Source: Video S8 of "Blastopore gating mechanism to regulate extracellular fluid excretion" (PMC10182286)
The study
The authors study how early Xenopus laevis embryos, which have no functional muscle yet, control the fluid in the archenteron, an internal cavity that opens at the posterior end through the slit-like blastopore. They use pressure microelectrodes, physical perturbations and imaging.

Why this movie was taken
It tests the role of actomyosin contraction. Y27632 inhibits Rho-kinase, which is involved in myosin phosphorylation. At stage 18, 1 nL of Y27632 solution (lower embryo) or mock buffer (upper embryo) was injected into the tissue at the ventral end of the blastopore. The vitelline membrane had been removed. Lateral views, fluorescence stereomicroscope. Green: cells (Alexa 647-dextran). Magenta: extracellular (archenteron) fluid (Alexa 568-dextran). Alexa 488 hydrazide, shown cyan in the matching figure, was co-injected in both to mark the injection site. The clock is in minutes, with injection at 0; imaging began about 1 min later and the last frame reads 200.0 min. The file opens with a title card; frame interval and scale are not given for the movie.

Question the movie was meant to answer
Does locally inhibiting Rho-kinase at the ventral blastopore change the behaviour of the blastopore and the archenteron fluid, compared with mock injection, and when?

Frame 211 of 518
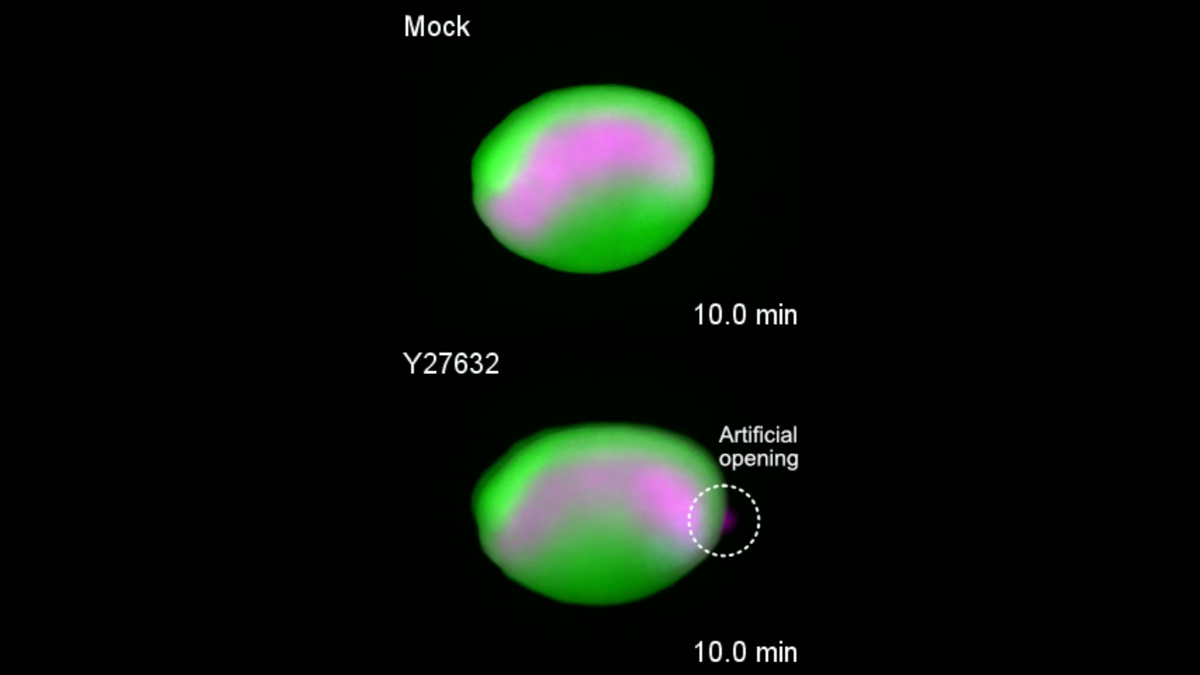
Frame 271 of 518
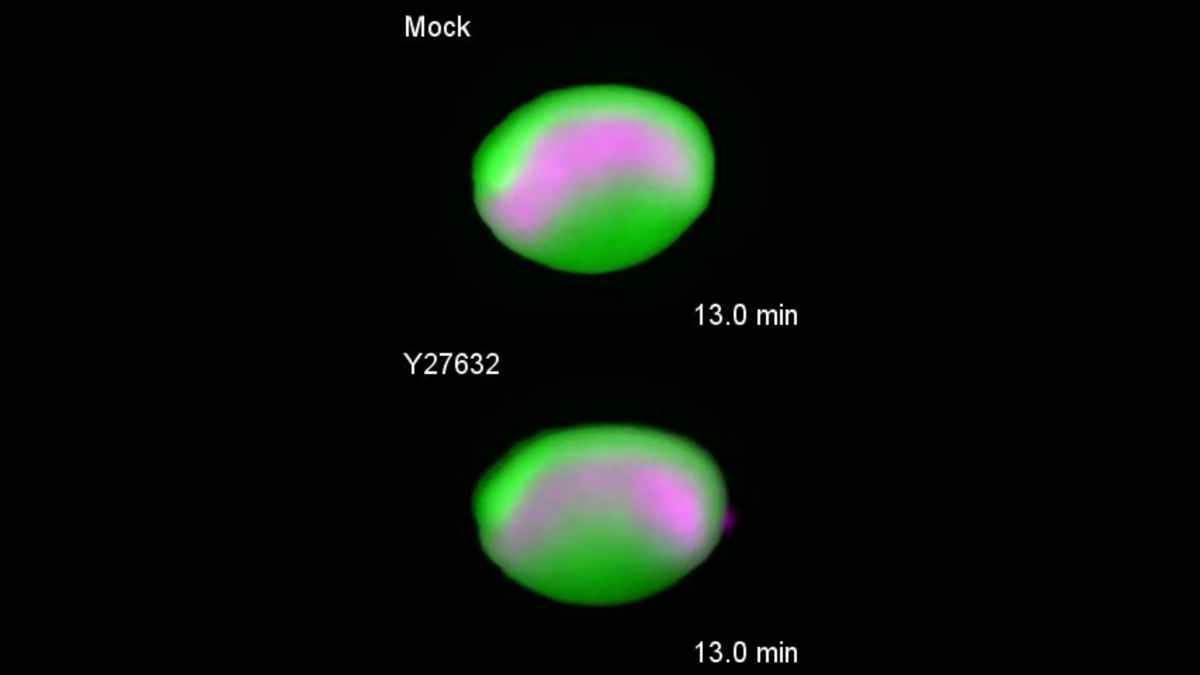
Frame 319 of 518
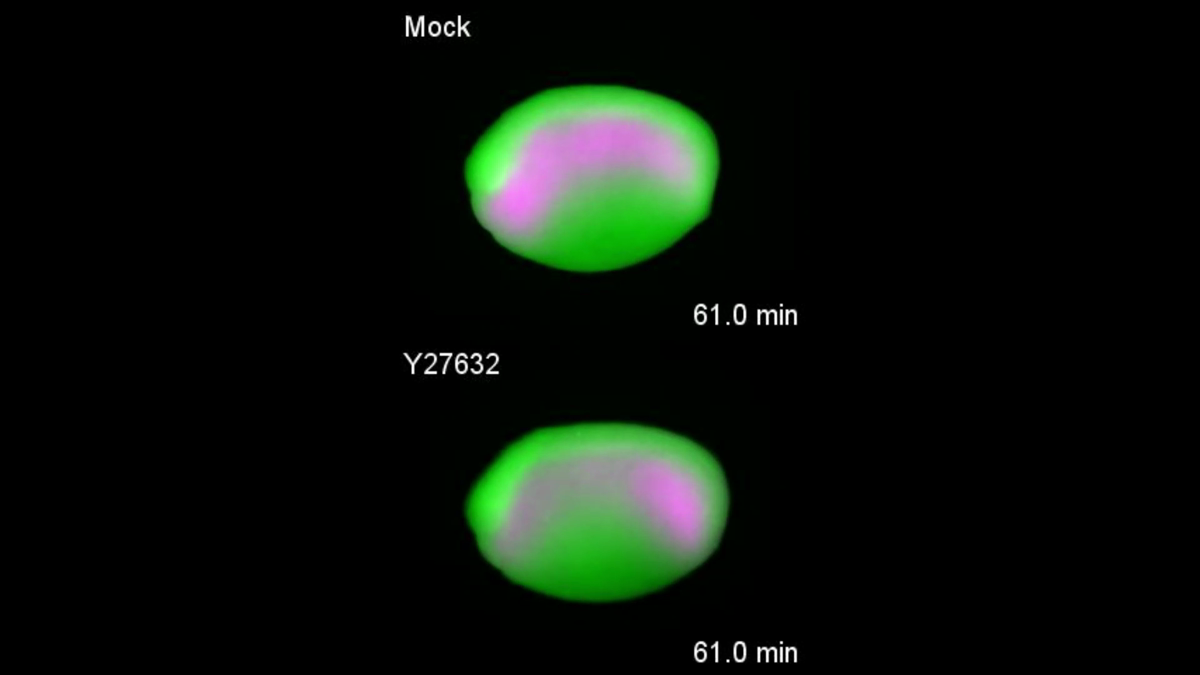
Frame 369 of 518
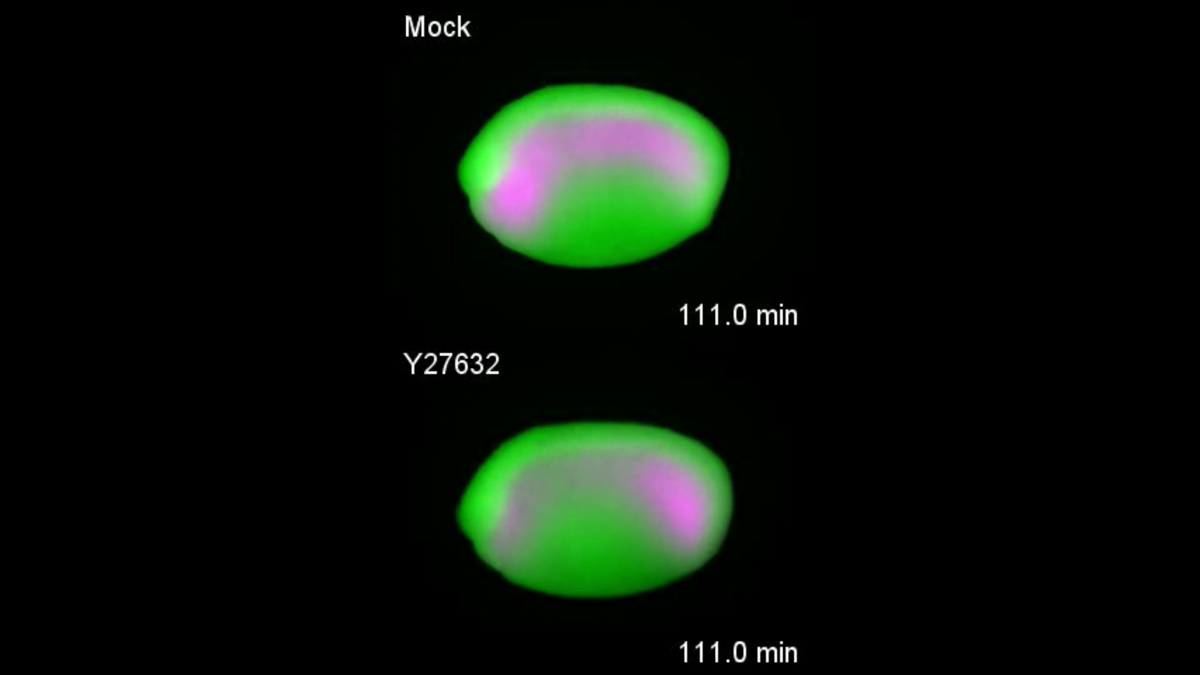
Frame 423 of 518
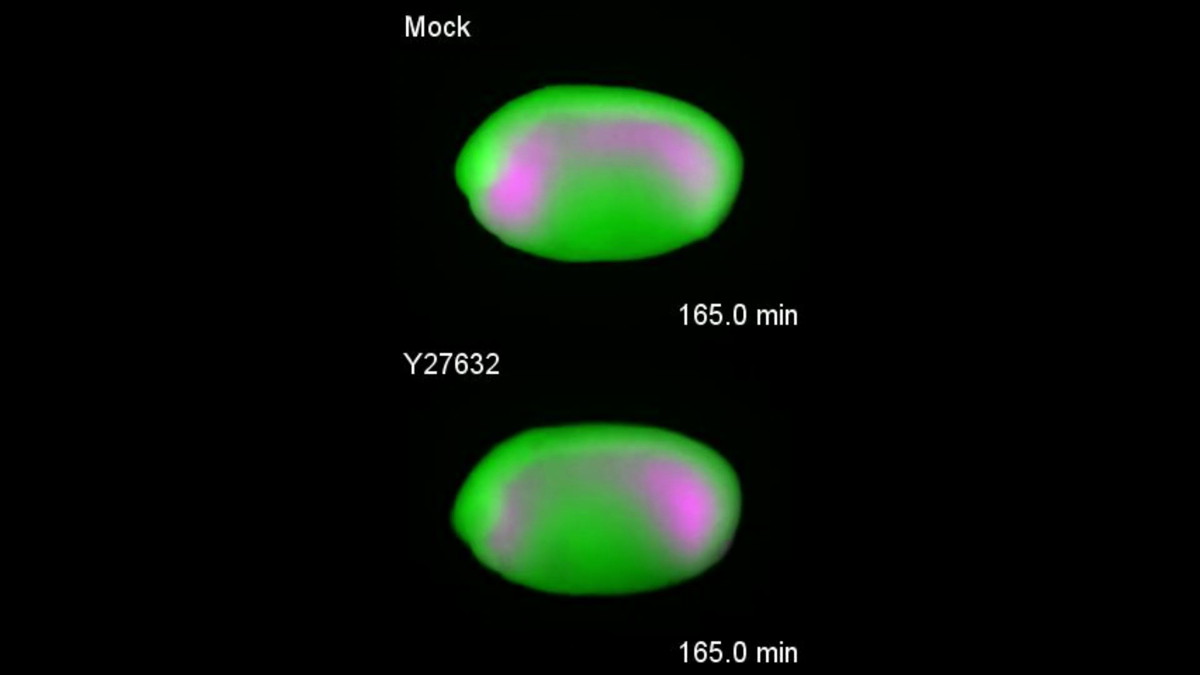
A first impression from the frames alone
One embryo uses two exits, and it is the late one that lies at the height of the original drug deposit. Seen: at 1 min the Alexa 488 patch lies at roughly 70% of the way from dorsal to ventral surface. The first bead (clear by 9-10 min, labelled artificial opening) emerges nearer mid-height. The 170-200 min release (labelled original opening) emerges back at about 70%, and no fluid leaves the early site then. These are rough readings from the frames. Inference: if Y27632 simply unsealed the tissue where it was injected, the first leak should have been at the ventral site. The dorsal part of the slit may depend most on Rho-kinase tension while the ventral part yields on a developmental schedule, or the early exit may be a separate hole that later healed. Growth and tilt of the posterior end could also move the apparent position.

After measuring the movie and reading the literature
Two leak heights, probably one moving blastopore
A drug-treated frog embryo leaks at mid-height early and lower about three hours later, but a foil strip marking the natural opening in one other embryo slides down by about as much, so a second hole is not needed to explain it.

The decisive test, a rear view of the slit in a drug-treated embryo, is not available, so the cause is inferred. What is seen is one Y27632 embryo (1 of 1 filmed).

The observation holds. The dye deposit at 1 min is centred 0.70 of the way from dorsal to ventral. Fluid first emerges between 4.5 and 6.5 min at 0.54, stays there, and stops by 42 min. A second release starts at 169 min at 0.73, with nothing at the old height until the plume spreads. The shift survives tilt correction (9 to 19 degrees).

The reading of two exits is not supported, because height on the outline is not a fixed place on the tissue. In Video S5 a foil strip sits in the blastopore. In that one embryo it slides from 0.38 to 0.72 and fluid then comes out at the foil. Matched by body elongation, the foil moves from body angle 4-7 to 17 degrees, and the Y27632 exits from 9 to 19. In the Y27632 embryo itself, the posterior-ventral corner of the outline moves 0.15 against 0.19 for the exit. Late exits start at about 0.7-0.8 in 4 of 4 comparison embryos. One moving slit explains most of the shift; posterior growth as its motor is assumed, not tested.

Several measurements do not fit exactly. The bead is 0.04-0.08 ventral to the matched foil, the exit outran the corner by 0.04, and the corner is a shape rather than a tagged cell. Each gap is smaller than a slit length (140 um, about 0.11 of height). The slit alone is too short for the whole shift.

The deposit matching the late exit height is probably coincidence. In the mock they differ (0.58 and 0.78), although mock tilt may supply up to half of that. The deposit lies about 270 um from the first bead. The drug probably spread to the slit, which suits the delay, but this is untested. The two injections were not placed alike.

The paper's counts (27/35 drug, 2/31 mock, 0/28 uninjected) make a needle hole unlikely. Its staining shows ventral pMLC lost and dorsal pMLC largely kept after ventral drug, and ventral loss before normal opening. That argues against a dorsal end yielding first, without excluding a small bias within the slit.

The source reports both openings and pictures both heights; I found no comment on them. Its legend calls the injection arrowhead 'blastopore', which may have prompted the puzzle. This is an ordinary shift, with one caution: exit heights at different stages need a marker on the slit.

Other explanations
1. Same moving slit, but different parts open early and late (dorsal first), about 12%. For: early bead is dorsal to the deposit; exit moved 0.04 more than the corner. Against: slit is about 140 um at all stages (Fig. S4D), about 0.11 of height, too short alone for 0.19; the bead is ventral, not dorsal, to the matched foil; ventral drug removed ventral pMLC and left dorsal pMLC largely unchanged (Fig. 6K, S7J); normal opening also loses ventral, not dorsal, pMLC (Fig. 5).
2. A separate needle hole that healed, about 6%. For: it seals by about 40 min; no rear view. Against: it is away from the deposit and near the expected slit; leak in 27/35 drug, 2/31 mock, 0/28 uninjected (Fig. 6H, a check, paper's counts).
3. Rotation or display artefact as the whole cause, about 2%. The shift remains after tilt correction (9 to 19 deg).

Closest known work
PMC10182286 (source, opened), nearest: both leaks and reclosure reported and pictured; its foil movie shows the marked slit moving ventrally. Left over: the numbers for exit height, the shift, and the deposit-to-exit gap.
PMC5896886 (passages opened): forces closing the blastopore at gastrulation and after; passages read do not cover leakage or late ventral displacement.
PMC9064293, PMC2231375: search listing only, not opened.
Ventral displacement of the frog blastopore/anal region as the tailbud grows is established knowledge recalled here; my searches did not retrieve a paper that shows it.

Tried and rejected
Exit measure without a thin rim mask picked up archenteron signal; replaced. Foil intensity centroid was contaminated by rim haze (0.44-0.55) and disagreed with the peak; peak kept because it matches the foil by eye. A faint mock rim signal at 22 min (sum 112) proved to be within scatter (up to 195) with no bead visible. Corner tracking is unusable in foil frames where it finds the foil and in late S5 control frames. Tissue texture was too smooth to follow by eye in the Y27632 embryo. Automatic repeated-frame check failed to run; clock labels used. Video S6 has no late time point.

